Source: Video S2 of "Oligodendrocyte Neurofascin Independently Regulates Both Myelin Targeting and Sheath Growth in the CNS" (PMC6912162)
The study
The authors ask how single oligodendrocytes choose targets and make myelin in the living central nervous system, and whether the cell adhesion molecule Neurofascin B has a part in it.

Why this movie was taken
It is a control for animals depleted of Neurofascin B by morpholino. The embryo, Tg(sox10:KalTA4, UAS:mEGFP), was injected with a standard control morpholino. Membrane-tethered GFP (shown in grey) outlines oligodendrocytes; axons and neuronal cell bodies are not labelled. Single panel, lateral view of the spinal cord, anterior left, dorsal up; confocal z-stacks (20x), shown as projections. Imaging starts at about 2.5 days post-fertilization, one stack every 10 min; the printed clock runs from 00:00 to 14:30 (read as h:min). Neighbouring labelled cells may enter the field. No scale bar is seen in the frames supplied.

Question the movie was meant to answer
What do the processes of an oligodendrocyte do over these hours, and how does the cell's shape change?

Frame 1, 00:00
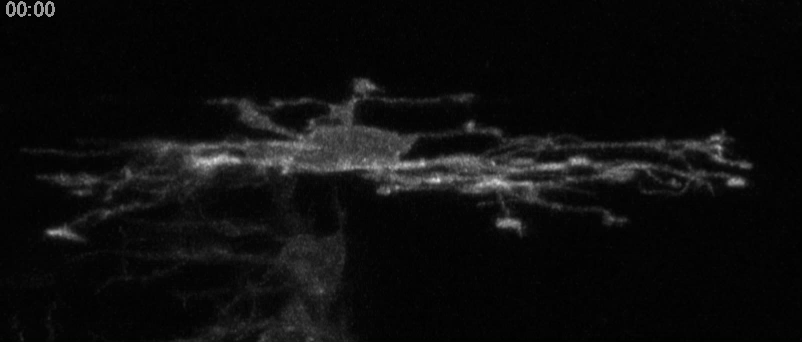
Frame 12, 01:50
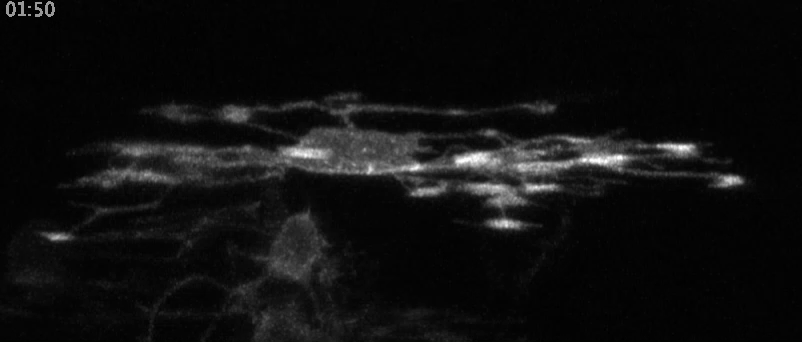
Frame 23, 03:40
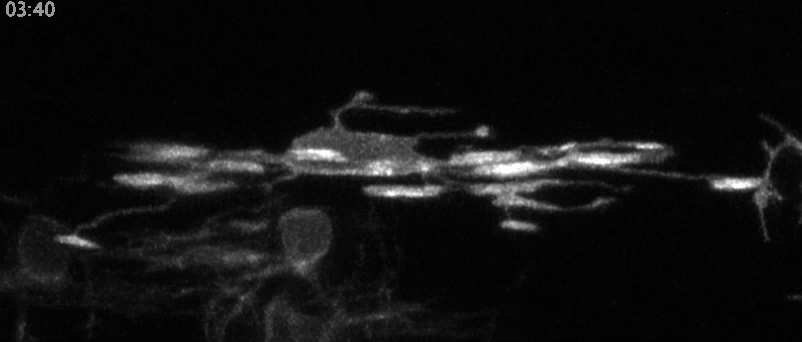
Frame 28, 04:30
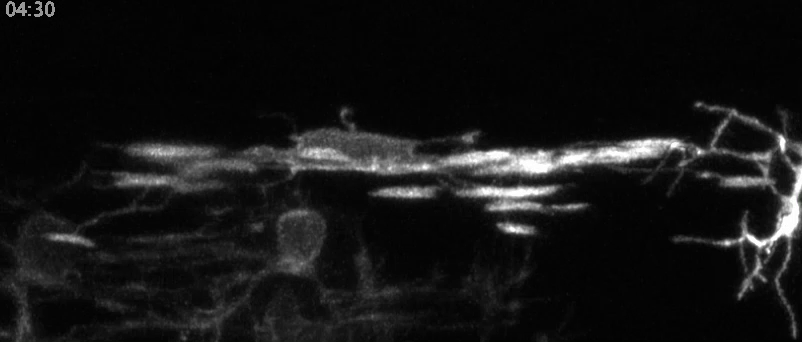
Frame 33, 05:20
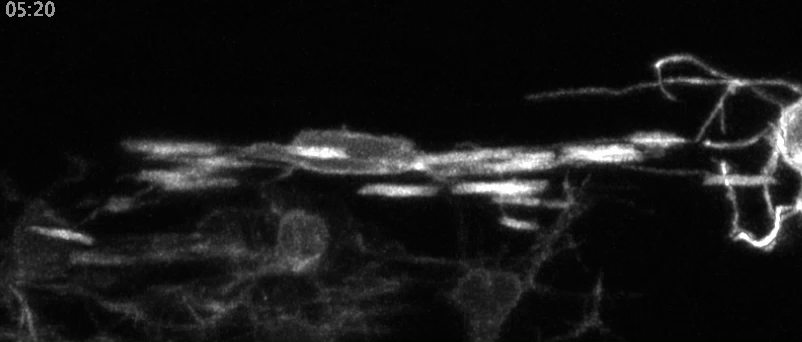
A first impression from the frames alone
Neighbouring terminals swap dominance within 20 minutes, and one becomes the far posterior segment. Seen: at 00:00 two adjacent posterior processes both end in small knobs. At 00:20 the dorsal one carries a large swelling and the ventral one is almost a point. By 00:40 the ventral one is a long bright bar and the dorsal one a small bulb. The dorsal end then thins (01:10-01:50), while the ventral bar survives to 14:30. The notes follow the survivor but miss this exchange. Inference: the two terminals may compete for membrane or a shared signal inside one cell, so part of target choice would be made between sibling branches. Two independent fluctuations are the simple alternative.

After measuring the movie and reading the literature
Neighbouring myelin buds fluctuate; no swap shown
Two neighbouring tips of one myelin-forming cell change relative size in a single 10-minute frame, but the in-between frames show both growing together, so this one pair gives no evidence that one tip grows at the other's expense, although a weak link could not be detected.

An oligodendrocyte choosing axons sends out processes whose tips swell into trial wraps; most are withdrawn. The first reader saw two posterior tips exchange size between 00:00 and 00:40 and proposed competition between sibling branches.

What is untested comes first: axons are unlabelled, nothing was ablated, and this is one pair in one cell. With ten 10-minute steps, the test would find a true correlation of -0.5 only 31% of the time.

The pieces are there, but not a clean exchange. The reader saw frames 1, 3 and 5. With every frame viewed and measured, the ventral tip is already larger at 00:00 and 00:10. It collapses in one frame, 00:20, and at 00:30 both are large, the dorsal one at its maximum. Changes do not covary negatively (+0.19; +0.15), and a value that high was never simulated under strong coupling. The ventral bar later shrinks and regrows without the dorsal tip, though a dim soma then allows some focus effect. Against this, levels over 18 frames are negatively related (-0.43, p 0.03), a trend made by ventral growth after the dorsal tip had gone. The stalks run apart, so 'sibling' is unproved. The outcome is right: dorsal lost, ventral kept.

The best explanation is largely independent fluctuation of trial wraps, an inference. Other contacts in this cell swing as much in 10 minutes. In two other movies, 0 of 5 adjacent pairs showed a significant negative relation of changes.

One lead remains. In the 2.5-minute wild-type movie, two contacts in series on one process change in opposite directions (rho -0.48, and -0.59 in a later window), visibly in frames 96-111. It is one pair, picked from six; it weakens in the clearest window (-0.30, p 0.18) and is not local at longer lags. Of three serial or in-line candidates, the other two, in the main movie and Video S3, failed. Transfer of membrane is untested.

The paper shows this cell at two times in Figure 5B, plots formation and retraction, and stresses that processes of one cell act differently at once; it does not discuss this pair. Repeated wrapping and unwrapping before one wrap is kept was measured with labelled axons in PMC10198724. The fluctuation is known in kind; competition is not supported.

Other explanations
1) D and V compete for membrane or a shared signal (about 10%). For: V is small when D first enlarges, D shrinks as V lengthens at 00:40, 18-frame levels -0.43 (p 0.03). Against: joint growth at 00:30, changes +0.09 to +0.19, V's second dip while D fades, stalks apart; strong coupling disfavoured by simulation. 2) V trades with a proximal contact C on its own process (about 10%). For: V's stalk leads towards C; changes against a wide C box -0.52 (p 0.017, frames 1-16). Against: post hoc; narrow box -0.09 (p 0.40); over 24 frames -0.10 (p 0.33). 3) Focus or local z-coverage (about 5%): soma and arbor are steady at 00:20, less so at 01:20-01:40; Methods say stacks spanned the cord to allow for z-drift, for the imaging described there. The still-frame sampling of the first reader explains why a swap seemed clean; it is not a rival cause.

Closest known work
Nearest: PMC10198724 (opened, passages; Almeida & Macklin 2023): zebrafish oligodendrocytes at 2.5-3 dpf, 5-min imaging with labelled axons; repeated wrapping and unwrapping of one axon domain, 72% of 25 domains tried more than once, 80-90% of ensheathments lost. Same: gain, loss and regain of trial wraps. Differs: axons labelled, many cells; no pairwise test between contacts in the passages read. PMC6912162 (source, opened): processes of one cell act differently at once. PMC7523326 (opened, passages; Nelson 2020): ablating some axons did not raise wrapping of others, which speaks against competition between targets, over days. PMC3911915 (opened, passages; Hjorth 2014): sibling neurites compete for tubulin, less with longer path distance; neurons, not oligodendrocytes. What is left as new: nothing for D-V; for contacts in series, one unreplicated lead.

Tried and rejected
D-V exchange: not supported; weak coupling not excluded. V-C in series: box-dependent. V against anterior knob: positive (levels 0.55-0.67, changes 0.41-0.79); V against lower knob: changes -0.35 to -0.45, lowest p 0.045; both post hoc, many comparisons. Video S1 A-B: changes +0.02, 10-min -0.19 (p 0.25). Video S1 B-P, not adjacent: changes -0.24 and -0.40, both at the floor of the shift test, not followed up, and a warning that negative values also occur between distant contacts. Video S3: changes 0 of 7 significant, but levels U-M -0.41 (p 0.04) and F-LL -0.52 (p 0.016), with drift through fixed boxes. Positive control: an imposed exchange on 40 points is found (-0.75 to -0.85), but at the real length power is 31% for -0.5. Odd/even frame alternation in Video S1: ratios 0.98-1.06, rejected. My first draft said the serial pair reversed 'twice' and that the seed effect was local; checks show eight brief crossings and locality at short lag only, so both are corrected.

